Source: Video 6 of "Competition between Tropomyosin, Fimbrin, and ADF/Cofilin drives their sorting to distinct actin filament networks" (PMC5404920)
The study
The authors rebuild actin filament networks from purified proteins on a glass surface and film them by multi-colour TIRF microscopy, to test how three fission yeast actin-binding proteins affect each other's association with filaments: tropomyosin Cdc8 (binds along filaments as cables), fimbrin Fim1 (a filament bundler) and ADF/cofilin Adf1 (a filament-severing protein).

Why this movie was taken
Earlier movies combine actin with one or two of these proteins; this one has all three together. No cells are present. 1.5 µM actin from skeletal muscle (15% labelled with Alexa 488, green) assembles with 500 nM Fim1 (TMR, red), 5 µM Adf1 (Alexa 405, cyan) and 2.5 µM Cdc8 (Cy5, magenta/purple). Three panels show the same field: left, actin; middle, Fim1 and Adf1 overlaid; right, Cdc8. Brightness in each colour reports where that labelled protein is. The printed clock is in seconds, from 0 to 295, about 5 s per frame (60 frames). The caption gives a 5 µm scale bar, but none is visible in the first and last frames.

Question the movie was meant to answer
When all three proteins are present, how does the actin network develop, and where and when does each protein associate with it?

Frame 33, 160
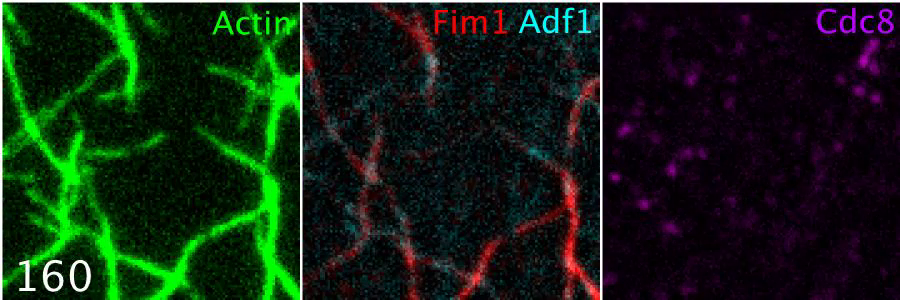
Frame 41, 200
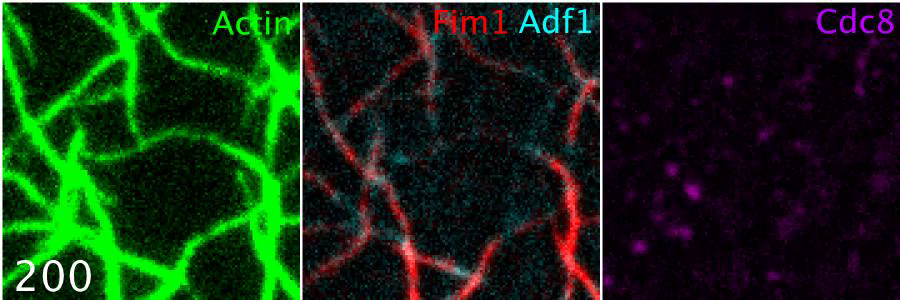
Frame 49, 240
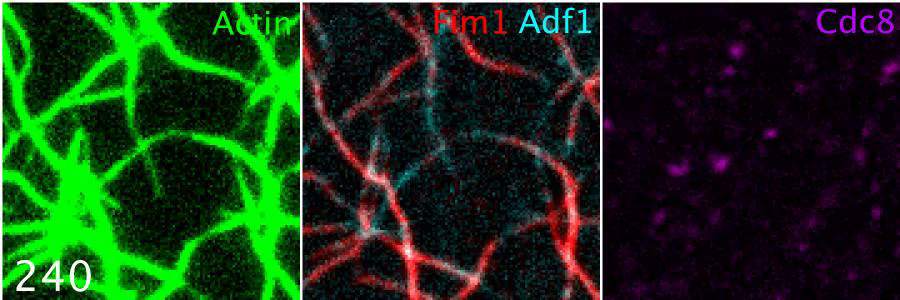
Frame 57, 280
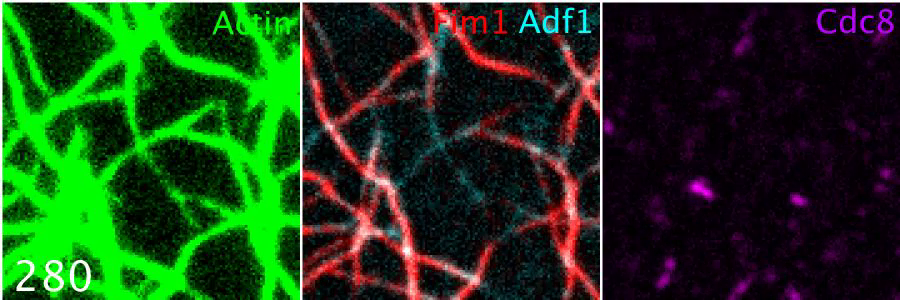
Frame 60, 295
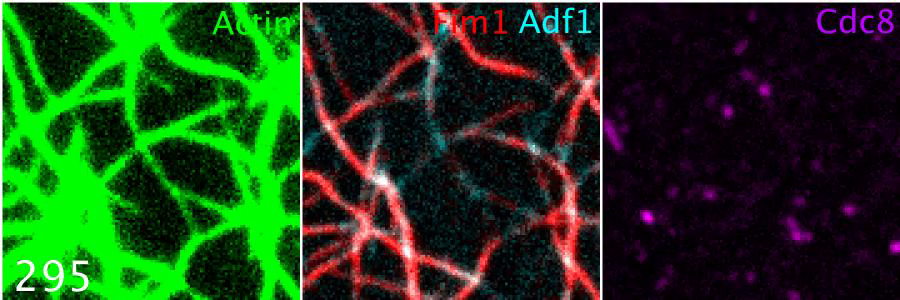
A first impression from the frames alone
A bent span breaks near the Fim1-rich/Fim1-poor border, straightens, and heals as a side-by-side fork. Seen: the span is an unbroken arc at 240 s. At 250 s it has parted, and by 260 s its left piece is straight and projects past the Fim1-rich bundle. By 275-280 s the bundle end lies against the side of that piece as a fork, and Fim1 extends onto the rejoined actin. Inference: the straightening means the arc stored bending energy, and the change from stiff bundle to flexible thin filament could focus curvature and Adf1 cutting at one point. Rejoining then turns a cut into a longer overlap and a new branch-like junction. This would be a mechanical route by which severing plus bundling remodels and thickens a network. Slippage of an existing overlap is not excluded.

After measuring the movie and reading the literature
Actin arc breaks near bundle edge, then rejoins
In one event, a thin curved actin filament parts close to where it enters a fimbrin bundle, its freed end straightens and keeps growing, and the bundle sticks back onto its side, much like the boundary cutting and re-bundling the authors already describe.

What cannot be settled comes first. No movie gives a matched control without Adf1, breaks were not compared with random positions, and filament polarity is unknown. The cause of this break is therefore inferred, from one event.

The event itself is real. By 180 s a filament growing from the left at about 1.1 px/s faced the static end of a right-hand filament, and from 185 s the two formed one arc. At 235-240 s the left part was thin with little Fim1, while actin stepped up from about x=190-200 and Fim1 from about x=198-206. A bright spot and a dip show at 245 s and a clear gap at 250 s. The left tip is then about 10-15 px from the step. Its deviation from a line falls from 1.4-1.9 px to 0.5-0.8 px, and it lengthens from 53 to 100 px in 30 s. The bundle end then lies along its side and Fim1 appears on the fork.

The best reading, at about 65%, is severing of a single filament close to its entrance into a Fim1 bundle, followed by relaxation, growth and lateral re-bundling. Several measurements weigh against parts of it. The break lies about 6 px from where the left tip stood before joining, so a failed end joint stays possible (about 30%). Adf1 rises there in only one noisy frame, together with its neighbours. Curvature peaks at x=158-174 and is low at the border, so bending was not focused there. The projection is mostly growth at 1.6 px/s, not a spring-like release.

Video 5 shows the full sequence once among about six author-marked severing sites. Another marked break there is on a nearly straight stretch, so strong bending is not required. In Video 3, without Adf1, the one joined span stayed whole in 16 frames viewed, though Cdc8 was present; my automatic continuity test failed its own positive control and is discarded.

The paper already reports the core: severing often at single/bundled boundaries, sharp changes in Adf1 density or filament flexibility as likely cause, and severed ends growing into bundles (Figures 7 and 8). That cofilin cuts bent actin more readily is also known. What is left is a description of straightening and a fork in two events, ordinary consequences of cutting a bent, growing filament beside a bundler. I score it low.

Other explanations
1. The two filaments separate at their old meeting point (weak overlap or failed end joint), no severing: about 30%. For: the freed tip at 250 s (183,119) is close to the pre-join tip (185,125). Against: actin doubles to the right from x=190-200 by 210-240 s, consistent with the left filament having grown along the bundle; peeling out a 60 s overlap should free a piece some 60 px longer (inference), yet it starts at 53 px; no doubled actin at x=174-190 up to 240 s. A butt joint that never overlapped is not excluded.
2. Break focused by bending at the stiff/flexible border: about 10% as an added contribution. Straightening shows elastic relaxation, but the break is not at the curvature peak and the projection is mostly growth.
3. Out-of-plane motion, photodamage or compression: about 5%. No drift, and changes persist over ten frames with consistent geometry; photodamage cannot be strictly excluded.

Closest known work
PMC5404920 (source; opened): nearest. Same boundary severing, same flexibility explanation, same growth and re-bundling. Left over: only a description of the straightening and side-by-side fork, n = 2 events.
PMC10949937 (fascin bundles and cofilin, 2024; opened, passages): bundling slows cofilin cluster initiation, severing at cluster boundaries is unaffected by fascin, and curvature may speed severing (Fig. S8). Different bundler; the passages read show no single/bundle border event.
PMC10111394 (review of actin bending; opened, passages): cofilin severs bent regions more efficiently, so the general mechanical idea is established.
PMC7961102 (abstract only): severing at bare/cofilin boundaries.
PMC6557641 (abstract only): same research programme; Fim1 and Adf1 enhance each other's activities.

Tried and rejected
- Automatic test of span continuity in Video 3: failed. The same measure did not detect the known breaks in Video 5 or in this movie, so its output is not used; the Video 3 statement rests on viewing frames.
- A minimal-cost trace jumped onto another bundle in frame 39; column ridge tracking replaced it.
- Two automatic tip trackers after the break locked onto the bundle or an upper edge; the angle-limited ray fit in a check was used.
- Curvature peak at the break: tested, not found.
- Doubled actin at the break beforehand: not found up to 240 s; the 245 s brightening comes with the break.
- Search of frames 12-30 of this movie for a second clear example at small scale gave no usable count. Enrichment of breaks at Fim1 borders is untested here.

